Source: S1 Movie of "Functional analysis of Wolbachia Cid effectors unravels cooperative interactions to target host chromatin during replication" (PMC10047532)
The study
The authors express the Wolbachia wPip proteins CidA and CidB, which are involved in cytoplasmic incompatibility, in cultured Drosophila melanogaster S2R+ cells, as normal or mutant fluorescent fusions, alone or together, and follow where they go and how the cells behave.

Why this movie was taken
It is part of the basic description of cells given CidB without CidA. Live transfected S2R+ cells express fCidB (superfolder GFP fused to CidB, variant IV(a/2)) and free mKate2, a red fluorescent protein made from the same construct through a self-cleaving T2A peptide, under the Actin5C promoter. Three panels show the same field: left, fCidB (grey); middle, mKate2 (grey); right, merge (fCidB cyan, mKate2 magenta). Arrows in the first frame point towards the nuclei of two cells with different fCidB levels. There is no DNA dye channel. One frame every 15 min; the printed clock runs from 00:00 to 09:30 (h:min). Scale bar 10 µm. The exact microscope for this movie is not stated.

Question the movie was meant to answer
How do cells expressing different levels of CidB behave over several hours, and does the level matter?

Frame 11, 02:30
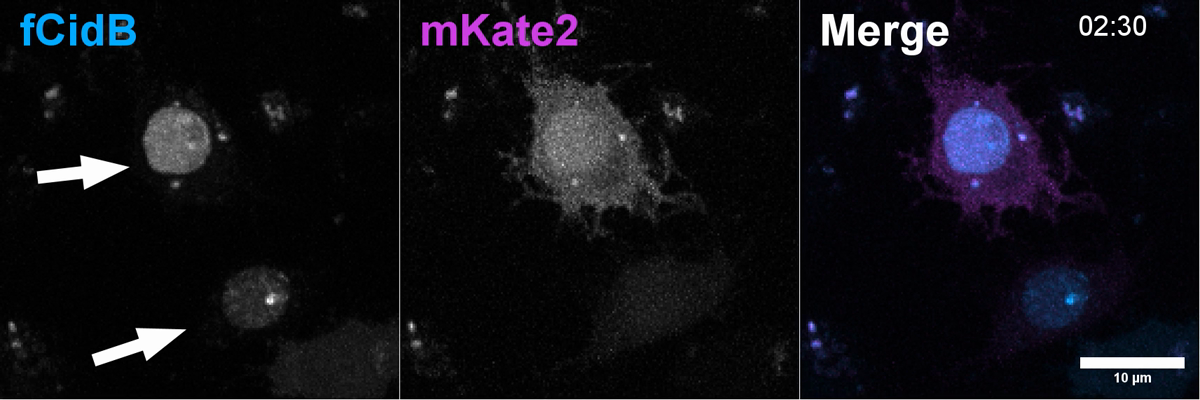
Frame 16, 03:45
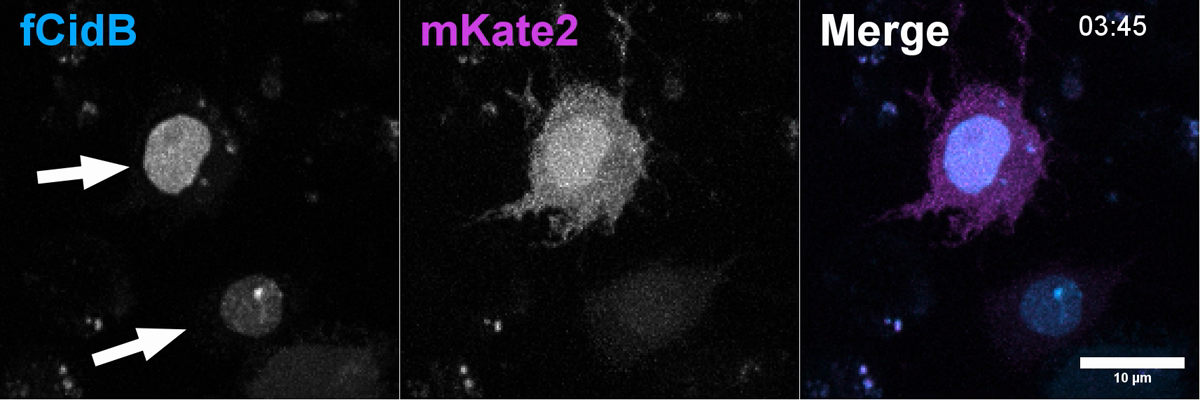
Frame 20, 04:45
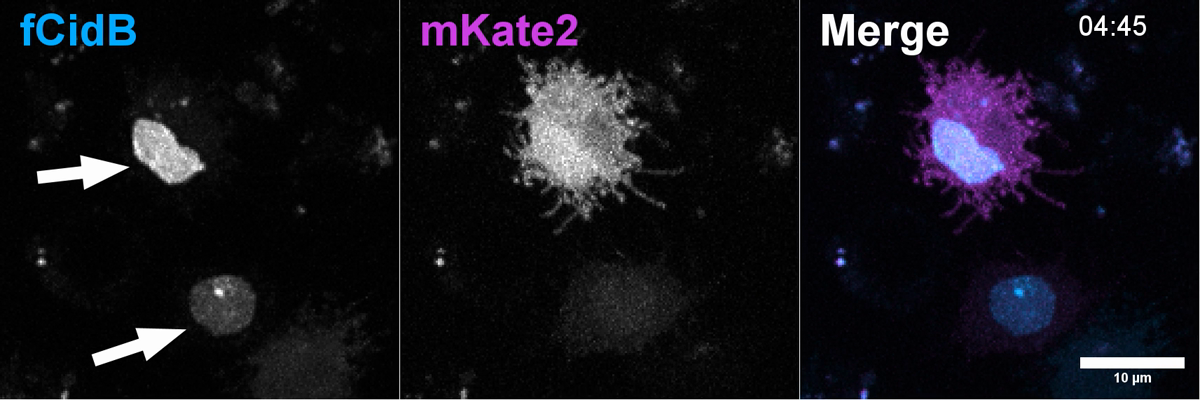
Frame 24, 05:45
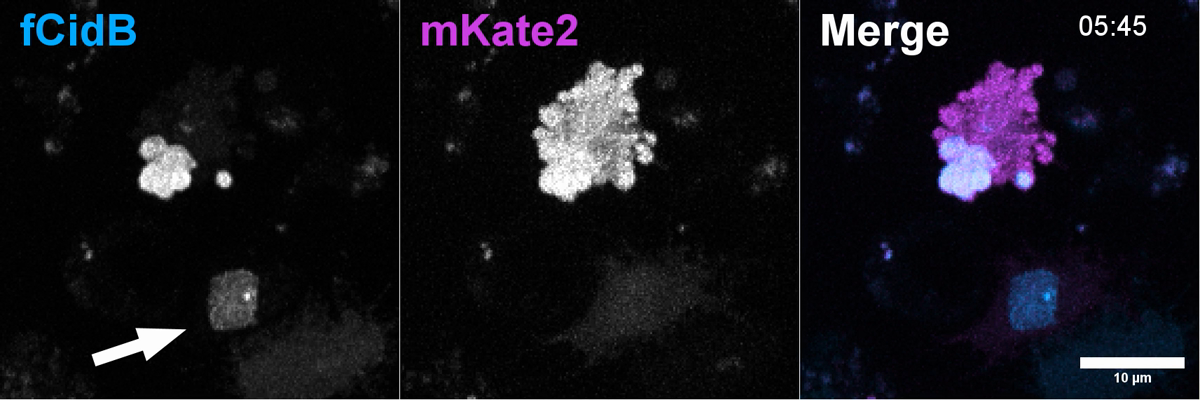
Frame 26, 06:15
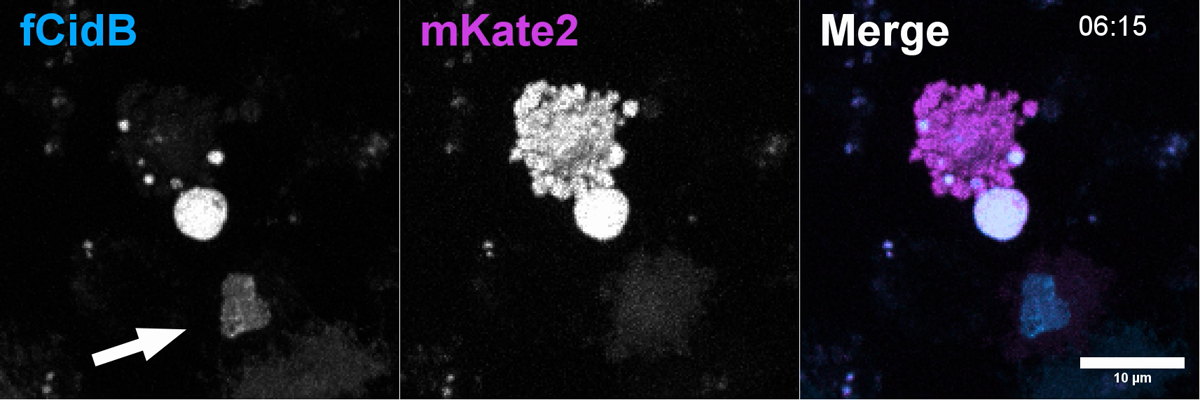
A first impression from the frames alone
The low expresser fails at a CidB level its neighbour tolerated, soon after that neighbour breaks up. Seen: the low expresser's nucleus notches at 06:00-06:15 with about the fCidB the high expresser had near 02:00 and carried for over two hours before buckling. The failure begins within about an hour of the neighbour's blebbing, and neighbour debris touches the cell by 07:00, after the nucleus had begun to deform. Inference: a simple nuclear concentration threshold does not fit. Time since expression began, cell state, depletion of a host target, or a signal from the dying neighbour could set the timing. Contact with debris comes too late to start it.

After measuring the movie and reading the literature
Dim cell dies at toxin level neighbour survived
In one movie of two neighbouring fly cells making the same Wolbachia toxin, the dimmer cell's nucleus failed 1.5 hours after the brighter one's, at a toxin level the brighter cell had carried for over three hours; why is untested, and a delayed effect within each cell is enough to explain it.

The decisive test cannot be run: it needs many CidB cells followed from onset, with a cell-cycle marker and distance to dying neighbours. This movie has two, and neither other movie opened shows CidB-alone cells over time.

What is seen. L, the dimmer cell, has a clear nuclear notch at 06:15, with 61-68 units of fCidB at 06:00-06:15. H, the brighter one, passed that level at 01:00-01:12, not near 02:00, and by the same concavity measure fails at 04:45, at 176 units. So 1 of 1 low cell fails at a level that 1 of 1 high cell carried for about 3.3 h. Display scaling cannot reverse this.

What follows. An immediate concentration trigger does not fit these two cells. A trigger with a delay does: both pass about 30 units 1.5 h apart and their nuclei fail 1.5 h apart. But with two cells and two free parameters this model cannot fail, and only a narrow band of levels works: raw levels of 36 or more give gaps of 2.25 h or more. A pure clock from onset does worse, predicting 0.4-0.5 h. I hold a delayed, low-level trigger as most likely, at about 50%, with cause untested.

Integrated exposure is weakened: H had 1.5-1.7 times L's exposure at failure, and an earlier dent in H that would have rescued it was seen by eye but not confirmed. Display gamma keeps it open. Cell-cycle state is open too, since the paper attributes death to an S-phase defect. L is not 'low' at its compact focus, which matches or exceeds H's brightest signal until about 04:00.

A signal from H is possible but not needed. L notches 0.5-0.75 h after H blebs. Debris reaches L at 06:30, after the notch, although thin processes came near or touched hours earlier. One adjacent green-only cell, of unknown identity, survives to 09:30. Within a 9.5 h clip chosen to show both deaths, such closeness is expected by chance in 15-33% of cases. Death-induced death is known in fly discs.

The source paper already uses this movie to say that low CidB kills, and its figures on these cells give no level against death time. What remains new is a level-matched comparison of two cells, not a mechanism.

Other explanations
1. Cell-cycle state, about 20%. The paper calls the S-phase defect the likely cause of death, so timing may depend on when each cell meets replication. For: a mechanism from the same cells. Against: nothing measured; no DNA or cycle marker here.

2. Integrated exposure, about 10%. L has 262 units·h at 06:15; H has 401 at 04:30 and 443 at 04:45, 1.5-1.7 times more. H reaches 268 at 03:30, but the dent that would rescue this model is not confirmed. Display gamma changes the ratio: at 0.7 it is 442 against 542 at 04:30, at 1.4 it is 133 against 274, so not excluded.

3. Signal from the dying neighbour, about 10%. For: L notches 0.5-0.75 h after H blebs; earlier process contacts; dying wing-disc cells can kill others. Against: CidB kills most cells anyway; 1 of 1 adjacent green-only cell survives (identity unknown, clipped); debris arrives after the notch. Two independent deaths uniform in a 9.5 h clip fall within 1.75 h in 33% and within 0.75 h in 15% of cases, before allowing for choice of clip; with a 48 h window it would be 7% and 3%, so coincidence is unremarkable only because the clip shows both deaths. No isolated low expresser exists to compare.

4. The bound pool matters, about 5%. Smoothed 99th-percentile signal in L is 143-185 from 02:00 to 05:45, equal to or above H until about 04:00. Against: L holds that for almost 4 h, so it is no immediate trigger either.

5. Depletion of a host target, about 5%. Cannot be tested here; predicts much the same as 2.

Artefact: no duplicate frames; L out of focus in frames 1-2; early arrow overlap spoils L shape in frame 18. None makes the level difference.

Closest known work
Nearest: PMC10047532 (source, opened in passages and figures). Same: low CidB also kills, shown with these same two cells. Left as new: the level-matched comparison of the two cells and the 1.5 h gap in nuclear failure, a measurement on n=2, not a mechanism.

PMC4461398 (opened in passages): human cells given TRAIL. Same: time of death varies between cells and is set by rate and timing of an upstream activity. Differs: stimulus, species, no expressed toxin.

PMC3779319 (opened in passages): dying Drosophila wing-disc cells kill others through Eiger and JNK. Same: one fly cell's death can follow another's. Differs: tissue, long induction, no CidB.

PMC13170316 (opened, keyword search): other Wolbachia genes in moth cells; no time-lapse result found. PMC10868858 (opened, keyword search, no match). PMC6881146: abstract opening only. PMC2858974: not available.

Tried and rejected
First automatic masks mixed arrows and the third cell into L; replaced by hand-seeded masks. Match 'near 02:00' rejected (01:00-01:12). Immediate triggers by nuclear median, total nuclear signal (H passes L's final total at 00:31-00:35) and focus peak all fail. The pure onset clock under-predicts the gap. My own early-dent reading of H at 03:30 failed a concavity measure that does detect the later buckling and L's notch. Exposure depends on gamma. In S3 the left cell sheds lobes while the CidA-CidB cell stays healthy; no clear information.

